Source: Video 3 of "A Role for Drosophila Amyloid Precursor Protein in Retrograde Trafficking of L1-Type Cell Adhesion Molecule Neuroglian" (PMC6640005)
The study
The authors examine what APPL, the only Drosophila homolog of Amyloid Precursor Protein, does in the giant fiber (GF) neurons of the adult fly, using live imaging of vesicle trafficking in their large axons (6–8 µm in diameter).

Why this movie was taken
It shows an APPL null mutant (APPLd), to be compared with a separate recording of heterozygous controls (APPLd/+). Nrg-GFP, a GFP-tagged form of the cell adhesion molecule Neuroglian, is expressed in the GFs with R68A06-Gal4; it labels vesicles and also the axonal membrane. The isolated central nervous system of a young adult (1–5 days old) was imaged by confocal microscopy in the cervical connective, without photobleaching. Single greyscale view, axons running horizontally; printed labels put the soma to the left and the synapse to the right. The paper gives 1 frame per second for these recordings; the file has 31 frames, with no clock or scale bar visible in the frames supplied.

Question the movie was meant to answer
How do Nrg-GFP vesicles behave in GF axons without APPL: do they move, in which direction, or stay in place?

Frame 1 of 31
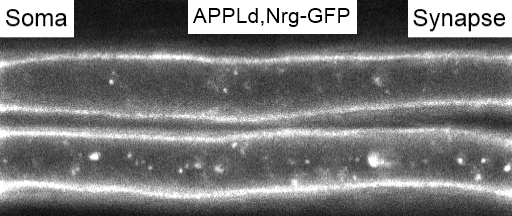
Two giant fiber axons run side by side through the cervical connective, carrying the fly's escape command from cell bodies in the brain to synapses in the thoracic ganglia. Neuroglian, a transmembrane adhesion protein, is made in the soma and must be shipped down the axon; in axons generally, kinesins carry such cargo along microtubules toward the synapse, while dynein returns endocytosed or ageing material to the soma. Nrg-GFP therefore reports both ends of this traffic: protein delivered to the axolemma, which outlines each axon, and protein still inside vesicles, seen as puncta in the axoplasm.

Both axons lack APPL, which has been proposed, like its mammalian relative APP, to link cargo to motors or to regulate trafficking. The recording asks whether vesicles still travel, and which way.

At the start, the mutant axons look intact, with continuous Nrg-bearing membranes, so at least some Nrg reaches this stretch of axon without APPL. The lower axon holds more puncta, from faint single spots to a few large bright bodies that are probably endosomes, lysosomes or vesicle clusters. The upper axon shows fewer, perhaps because the optical section cuts it differently. A few puncta lie close to the membrane. One frame cannot distinguish moving vesicles from stalled ones.

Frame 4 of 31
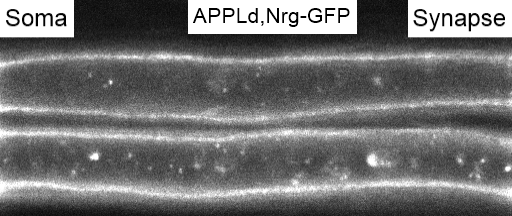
Vesicle transport continues in both directions without APPL. In the upper axon, a small Nrg-GFP vesicle near the membrane runs toward the synapse, covering about 40% of the axon's width, then slows beside a fainter, stationary spot. At 1 frame per second and the published axon diameter, that averages roughly 1 µm/s, in the range of fast kinesin transport. In the lower axon, an elongated spot under the membrane resolves into two, and the leading one moves soma-ward, faster in the last step. The pair could be a splitting carrier or two overlapping vesicles coming apart. Other small vesicles also head for the soma: one slips past a stationary punctum in the lower axon at about 0.7 µm/s, and a faint one in the upper axon covers about 1.2 µm/s. Dynein is the likely motor for these.

Neighbours do not share this motion, so it is neither tissue drift nor bulk flow. Many puncta, including the two largest bodies in the lower axon, stay put, while faint material beside the larger body rearranges. They may be tethered, paused or too bulky to move. APPL is therefore not strictly required for motor-driven transport, but a handful of runs in three seconds cannot show whether frequency or speed is altered.

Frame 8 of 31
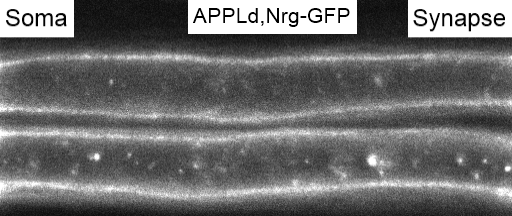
Transport toward the soma now shows in both axons. In the upper axon, near the synaptic end, a faint Nrg-GFP vesicle comes in along the inner membrane and travels soma-ward at roughly 0.7–0.9 µm/s (scaled from the published diameter), slowing at the end, and a second follows the same direction deeper in the axoplasm. Nearer the soma in the same axon, another keeps a steadier pace of about 1 µm/s. In the lower axon, the vesicle under the upper membrane continues soma-ward at about 0.7 µm/s, and a small spot moves the same way until it lies just under the largest body. This fits dynein-driven carriers, perhaps endosomes, and the last one could be meeting a larger organelle, though no fusion is seen.

Synapse-ward travel also continues: the vesicle that had slowed in the upper axon resumes, covering almost 3 µm in three seconds before it fades, so its halt was a brief pause.

The large bodies only jiggle in place. Thread-like material between two stationary bodies near the synaptic end breaks up, leaving compact spots; it may be a tubule or passing small vesicles.

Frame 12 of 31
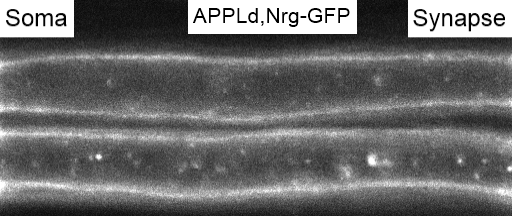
Some vesicles run past stationary organelles while others stay where they are, so transport persists in both directions without APPL. In the lower axon, the small Nrg-GFP spot beneath the largest body keeps moving toward the soma at roughly 1 µm/s (scaled from the published diameter) and reaches the strand-like material near the lower membrane. It passed the body rather than joining it, which weakens my earlier suggestion of a meeting. In the upper axon, the vesicle that entered deeper in the axoplasm near the synaptic end heads soma-ward at about 1.5 µm/s, while the one along the inner membrane pauses for about three seconds and then moves again. Dynein remains the likely motor for these. Beside the paused one, a faint vesicle travels the other way, synapse-ward at about 0.9 µm/s, presumably on kinesin; opposite traffic shares the same few micrometres of axon.

The largest body keeps its position and its side extension. The bright body nearer the soma shifts only a fraction of a micrometre synapse-ward, separating more clearly from a faint neighbour. The strand-like material gathers into a rounder, brighter patch as the running vesicle arrives, so part of the change is probably added cargo rather than remodelling. With carriers passing nearby, a complete block of the axon is unlikely; the fixed bodies are probably tethered or lack net motor force.

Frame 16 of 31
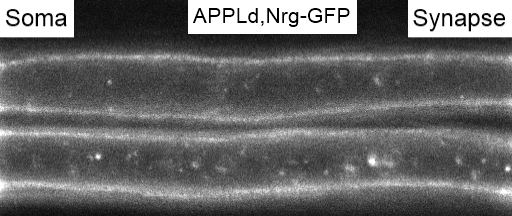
Dynein-type, soma-ward transport now dominates what can be followed, and single mutant axons carry vesicles at different speeds. In the upper axon, the Nrg-GFP vesicle I had been following keeps heading soma-ward frame after frame, at about 1.5–1.8 µm/s (scaled from the published diameter), slowing slightly as it nears a stationary punctum. A second, close to the inner membrane near the synaptic end, creeps the same way at roughly 0.6 µm/s, and a third moves along the same membrane closer to the soma at a similar or slightly higher speed. The difference may reflect motor number, opposing kinesins or drag.

In the lower axon, a compact vesicle emerges from the patch near the lower membrane and moves soma-ward at about 0.6 µm/s, leaving diffuse material that later looks more compact. It is probably the vesicle that had run beneath the largest body and into the patch: it leaves on the same line and in the same direction, more slowly. Passage through a cluster therefore fits better than budding from an endosome, although the two overlapped too closely to exclude exchange.

The largest bodies remain fixed, and no clear synapse-ward run appears; four seconds is too short to call anterograde transport impaired.

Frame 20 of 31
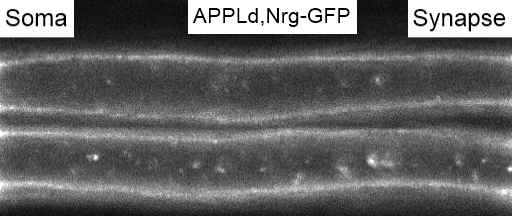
Soma-ward transport in the mutant axons turns out to be stop-and-go, with each carrier on its own schedule. In the lower axon, the compact Nrg-GFP vesicle that left the patch near the lower membrane hesitates and then runs toward the soma at about 1 µm/s (scaled from the published diameter), ending beside a fixed spot at the membrane. They could be docking or just overlapping. A second vesicle ahead of it makes a faster run, up to roughly 1.5 µm/s, then halts for the last two seconds. Dynein probably drives both, with pauses when it detaches, is opposed by kinesin or meets an obstacle.

In the upper axon, the vesicle along the inner membrane near the synaptic end continues soma-ward at about 0.8 µm/s. Another passes a stationary punctum mid-axon at a similar speed, while the inner-membrane vesicle nearer the soma runs briefly and then stalls. The patch in the lower axon shifts almost 1 µm soma-ward and stretches obliquely, as a pulled tubule or separating cluster would. The largest bodies only jiggle, so immobility on this timescale can mean a pause as well as tethering. No clear synapse-ward run appears.

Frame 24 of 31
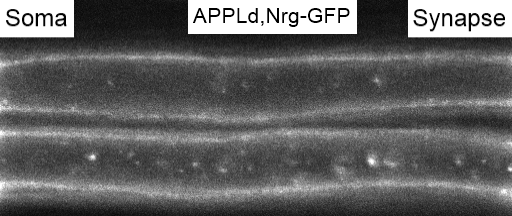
Paused carriers restart in both mutant axons. In the lower axon, a small Nrg-GFP vesicle, probably the one that had just halted, waits another second, then steps soma-ward at roughly 1 µm/s (scaled from the published diameter) and slows almost to a stop within two seconds. In the upper axon, the vesicle stalled along the inner membrane nearer the soma runs about 3 µm soma-ward in three seconds and then pauses again. Restarts without visible contact with another organelle suggest that the pauses were not permanent tethering. Dynein re-engaging, or winning over kinesin, would explain them. The other inner-membrane vesicle, toward the synaptic end, barely advances, so it has probably paused.

The stretched patch near the lower membrane dims modestly and becomes diffuse, with only a small shift; some contents may have dispersed or left the optical section, and delivery to the axolemma is possible but not shown. Farther toward the soma in the same axon, a faint diffuse cluster creeps synapse-ward at about 0.4 µm/s, slowly enough to suggest drag or opposed motors.

The largest body stays anchored, while its side extension looks more like a separate neighbour. No fast synapse-ward run appears.

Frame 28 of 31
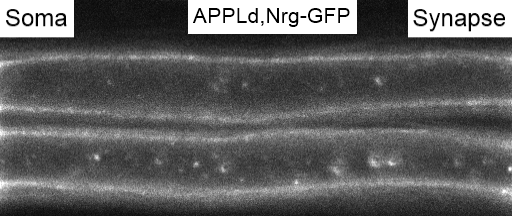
Parked organelles change internally or in depth while a fast carrier runs past below them. In the lower axon, a small Nrg-GFP vesicle near the lower membrane travels soma-ward at about 1.2 µm/s (scaled from the published diameter), lost for one second on the way, as a dynein-driven carrier dipping out of the section would be. A compact spot at the lower membrane brightens, but it has sat there from the start, so this is more likely a change of depth than an arrival. The patch near it also looks brighter and more compact as it creeps slightly soma-ward, so my suggestion that its contents had dispersed is weakened.

The largest body loses its bright core and looks more curved or hollow, as its neighbour sharpens into a distinct spot. Rotation or a depth shift could explain this as well as remodelling of a multi-vesicle cluster; exchange between them is not shown. The bright body nearer the soma creeps synapse-ward, about 0.5 µm over four seconds, far slower than the fast runs, perhaps under opposing motors or drag. The diffuse cluster that had been creeping synapse-ward turns back by nearly 1 µm, as balanced motors would allow.

The vesicle along the upper axon's inner membrane fades from view.

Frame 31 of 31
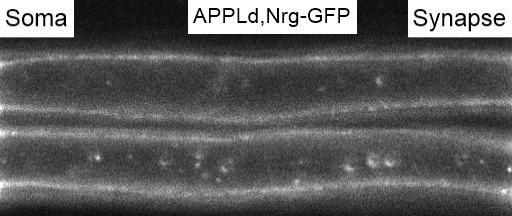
Traffic in the lower mutant axon runs both ways. The small Nrg-GFP vesicle near the lower membrane passes below a stationary body toward the soma, slowing from about 1.4 to 0.7 µm/s (scaled from the published diameter), as a dynein-driven carrier nearing a pause would. Another faint spot runs soma-ward for two seconds at about 1 µm/s and then holds beside a fixed punctum for the last second; nothing shows whether they dock.

The patch just soma-ward of the largest body becomes compact and moves synapse-ward, about 1.5 µm in three seconds, reversing its earlier soma-ward creep. Kinesin probably pulls this bulky cargo against drag or opposing dynein. It was therefore paused or weakly driven rather than permanently anchored. The diffuse cluster nearer the soma also turns synapse-ward again, in the last second.

The largest body and its neighbour stay put, as do the clearest upper-axon puncta. Without APPL, then, Nrg vesicles still move in both directions alongside many stationary ones. Soma-ward runs were easier to follow here, but judging frequency, speed or pausing requires the control recordings.

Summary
Giant fiber neurons make Neuroglian in the soma and ship it along the axon. In axons generally, kinesin drives vesicles toward the synapse and dynein returns them. Nrg-GFP reports both the axolemma and the vesicles in transit.

Without APPL, both axons kept continuous Nrg-bearing membranes, and traffic ran throughout the 30 s (at 1 frame/s). In the first 6 s, one vesicle ran synapse-ward at about 1 µm/s with a brief pause, and another went that way near 8–10 s. Soma-ward runs appeared in both axons in every interval through frame 24 and in the lower axon to the end, mostly at 0.6–1.8 µm/s (scaled from the published diameter), often broken by pauses and restarts. One carrier ran beneath the largest body, apparently through a patch of material, and on toward the soma, about 13 µm in 14 s. Near the end, a bulky patch shifted synapse-ward.

Many puncta stayed put, including the largest body in the lower axon, which vesicles could pass. They are probably endosomes, lysosomes or clusters that were tethered, paused or held by opposing motors.

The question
The movie answers it: without APPL, some Nrg-GFP vesicles move in both directions, more of those followed going soma-ward, while many stay in place. Synapse-ward runs are clearest in frames 1–7 and 9–11, with a slower shift of a bulky patch in frames 28–31. Soma-ward runs appear from frame 1 to 31. Stationary puncta persist throughout, notably the largest lower-axon body and two upper-axon puncta.

APPL is therefore not strictly required for transport in either direction. The soma-ward excess may be partly sampling: in wild-type giant fibers most synapse-ward Nrg vesicles travel at 1.6–2 µm/s, and imaging at one frame per second suited only slower ones [PMC5570280]. The matching heterozygous recording, examined the same way, also shows frequent soma-ward and occasional synapse-ward runs, but only about 3–4 persistently fixed spots against about 31 here. The visible difference is thus the standing population of immobile vesicles. Weakening dynein through Lis1 knock-down also multiplies stationary Nrg vesicles in these axons [PMC5570280], so less effective soma-ward transport is one possible cause. One recording of each genotype cannot establish it, and more axons are needed to compare run number, speed and pausing.

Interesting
First, the patch soma-ward of the largest body changes position back and forth, with the synapse-ward shift ending near where it lay at frame 16, and a diffuse cluster nearer the soma does the same in frames 19–31. This could be a kinesin–dynein tug-of-war; vesicles carrying only purified dynein and kinesin-3 also run, pause and reverse [PMC10662051]. Confidence is moderate, because their contents may have changed. Faster imaging with partial motor knockdown would test it.

Second, the largest body begins as one bright mass with a side extension and ends curved or hollow, beside a distinct neighbour. It may be a cluster separating or an endosome remodelling. The change in appearance is clear, but rotation or focus could cause it. Fast volumetric imaging with Rab5, Rab7 and lysosome markers would help.

Third, the lower axon holds more bright puncta than the upper one throughout. Cargo load could differ between the paired neurons, through expression or clearance, but one optical section makes this uncertain. Full z-stacks of both axons in several mutants and controls would distinguish biology from sampling.

